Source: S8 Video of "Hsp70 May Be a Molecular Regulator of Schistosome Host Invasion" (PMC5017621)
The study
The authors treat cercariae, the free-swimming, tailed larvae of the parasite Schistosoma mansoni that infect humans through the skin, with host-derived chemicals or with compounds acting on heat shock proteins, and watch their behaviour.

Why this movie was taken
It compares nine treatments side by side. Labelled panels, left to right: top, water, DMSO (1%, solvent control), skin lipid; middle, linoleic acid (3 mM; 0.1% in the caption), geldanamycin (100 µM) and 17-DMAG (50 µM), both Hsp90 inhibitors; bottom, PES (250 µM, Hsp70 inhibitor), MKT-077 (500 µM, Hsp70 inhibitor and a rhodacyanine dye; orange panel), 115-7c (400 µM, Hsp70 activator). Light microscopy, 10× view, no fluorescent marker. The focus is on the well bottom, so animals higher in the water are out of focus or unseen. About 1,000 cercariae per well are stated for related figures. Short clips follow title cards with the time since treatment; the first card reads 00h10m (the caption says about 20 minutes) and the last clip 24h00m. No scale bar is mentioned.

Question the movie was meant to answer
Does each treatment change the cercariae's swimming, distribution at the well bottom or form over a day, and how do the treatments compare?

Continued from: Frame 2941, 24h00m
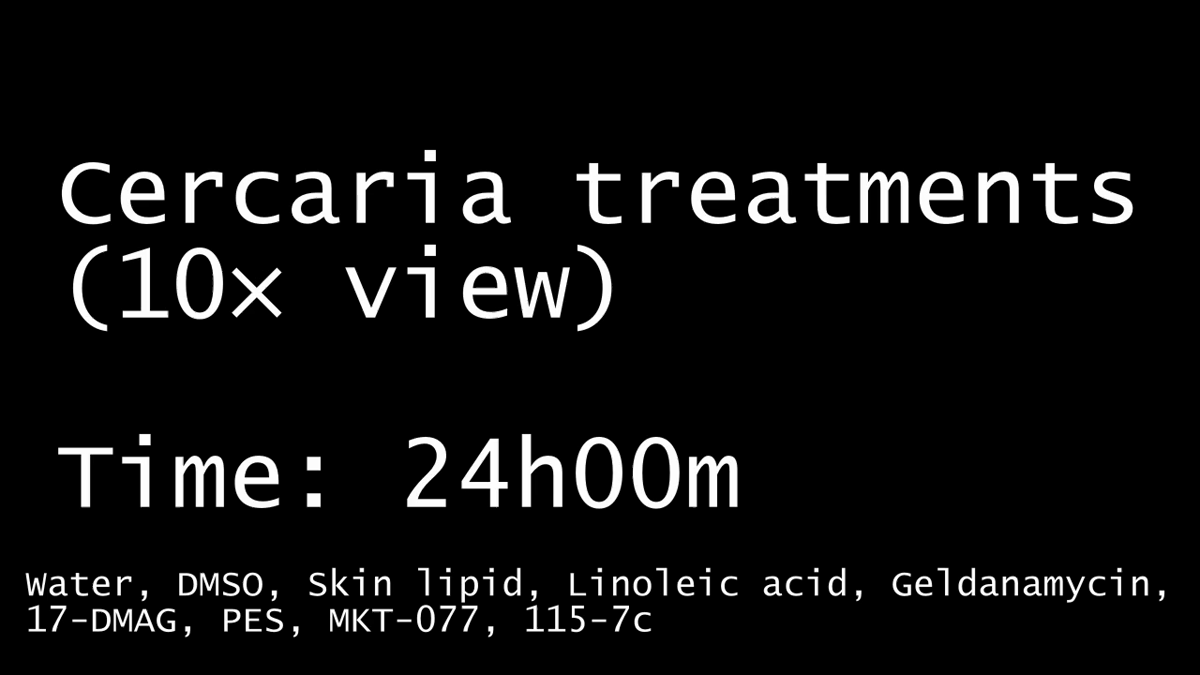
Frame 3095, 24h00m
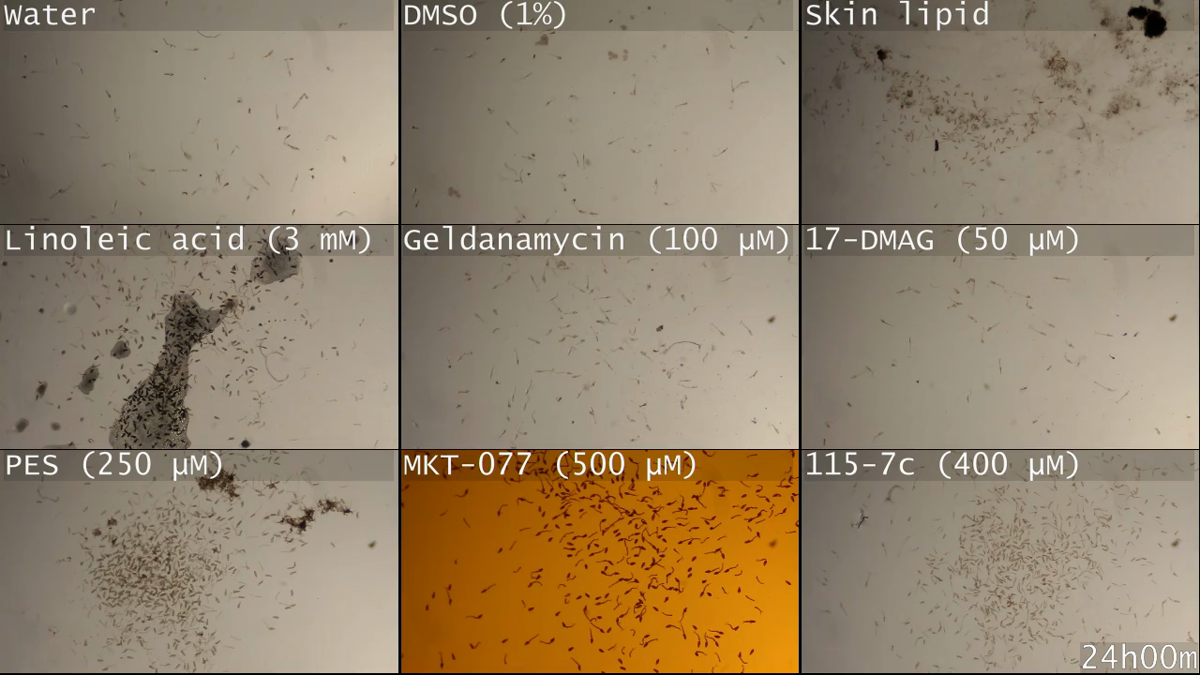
MKT-077 larvae now show a delayed effect that stands out from the controls: many dark larvae crowd the well bottom, where they lay dispersed at four hours, while water and DMSO stay sparse. Slow loss of swimming is likely, perhaps as this mitochondria-seeking dye drains energy supply or Hsp70 clients fail, though handling could also have gathered them. Their darkness fits dye uptake, which would weaken my idea that the tegument keeps it out. Many still have a head and tail, but bare oval heads and loose tails lie between them, so a part of the population has lost its tails.

PES larvae have largely come apart into a crowd of short, separate, tailless heads with pale strands among them, and only small tangled clumps remain. Shedding the tails may itself have freed them, though weakened glue or disturbance could also explain it.

115-7c larvae have now mostly lost their tails too: short, bare bodies with loose strands fill the crowd where many long larvae lay at four hours. Most larvae in water, DMSO and both Hsp90 inhibitors still have tails, so age alone does not account for this.

Linoleic acid and skin lipid bodies remain short and recognisable, without mass disintegration, but viability is unknown. Neither Hsp90 inhibitor shows comparable crowding.

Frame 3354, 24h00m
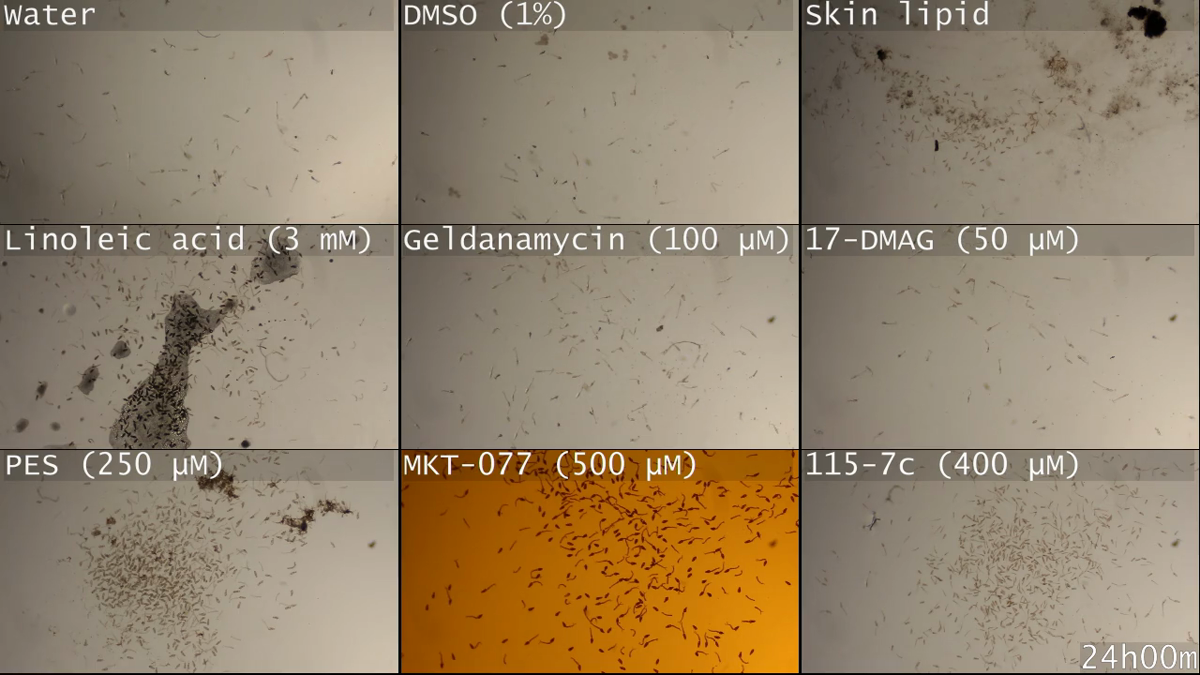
Movement has now stopped in nearly every larva in MKT-077, PES and 115-7c. The dark MKT-077 bodies keep their bends and places, whereas they swam and turned at four hours. PES heads show no bending of their own; the whole crowd merely spreads outward by about a tenth of a body length, which looks passive. In 115-7c, the most active well at four hours, the mass of short bodies is still, and only two or three larvae and a small dark tangle beside the crowd change position or shape.

Larvae in water and DMSO still move, some swimming along curved or circling paths, so ordinary glycogen exhaustion, which I expected might stop the controls too, does not explain the arrest. Swimming also survives in geldanamycin, where one larva traces a ring, and larvae still travel in 17-DMAG, so a day of Hsp90 inhibition has not abolished it.

Arrest in both Hsp70 inhibitors and in the activator makes general toxicity a strong candidate, although disturbing Hsp70 in either direction could also end badly. Paralysis, quiet transformed heads and death look alike here. Linoleic acid and skin lipid bodies barely change either, leaving their viability open.

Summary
Schistosoma mansoni cercariae balance tail-driven swimming, sinking and rest on a fixed glycogen store, and abandon swimming when they sense skin lipid. In linoleic acid, larvae writhed among the oil at 10 minutes, were almost motionless by 40 minutes, and by 1 hour were mostly short, bare heads with loose tails. Skin lipid larvae gathered on the lipid and followed the same course, mainly between 40 minutes and 1 hour. These bodies stayed intact to 24 hours, but shape alone does not show life.

PES larvae writhed without swimming from 10 minutes, settled into a dense patch by 20 minutes and clumped by 40 minutes. Tail loss appeared by 2 hours, movement had almost ceased by 3 to 4 hours, and by 24 hours most of the clump had come apart into still, tailless heads. 115-7c larvae crowded loosely and moved vigorously through 4 hours, then were mostly tailless and still by 24 hours. MKT-077 larvae stayed sparse and swimming through 4 hours, then dark, crowded, partly tailless and still by 24 hours. Larvae in both Hsp90 inhibitors stayed near the range of water and DMSO, mostly tailed, with some still swimming or travelling at 24 hours.

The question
The movie answers partly. Distribution is clear: PES clumps (00h40m to 04h00m), 115-7c crowds loosely without clumping, MKT-077 crowds only by 24h00m, and the host lipids gather larvae beside or over lipid. Form changes most in linoleic acid and skin lipid (widespread tail loss by 01h00m), then PES (from 02h00m), then 115-7c (a few by 04h00m, most by 24h00m) and part of MKT-077. Geldanamycin and 17-DMAG show no clear difference from DMSO. Swimming is answered in part: corkscrew paths near the bottom show it surviving in water, DMSO and geldanamycin, with travelling larvae in 17-DMAG at 24 hours, while movement is lost in PES by about 4 hours and in MKT-077 and 115-7c between 4 and 24 hours. Larvae higher in the water are unseen. With one field per treatment and high doses, the movie cannot separate chaperone effects from toxicity, or paralysis and quiet transformation from death.

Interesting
1. PES larvae pass through writhing without swimming, clumping, tail loss and arrest within about 4 hours, without added skin lipid. The order is clear; whether it is induced transformation or injury is a guess. Staining for gland secretion and glycocalyx, a viability dye, and transfer of heads to culture medium would tell them apart.

2. MKT-077 acts late, though PES, also an Hsp70 inhibitor, acts within minutes. Slow mitochondrial failure or dye build-up could explain the delay. I am fairly sure of the timing, unsure of the mechanism. Measure ATP, oxygen use and dye uptake over time, then wash out the drug.

3. 115-7c, an Hsp70 activator, keeps larvae active for 4 hours yet ends, like PES, with still, tailless heads. Either Hsp70 must be held within limits, or both compounds are simply toxic at these doses. I am fairly sure of the shared end state, unsure of the cause. Imaging between 4 and 24 hours, lower doses and an inactive relative of each compound would test it.

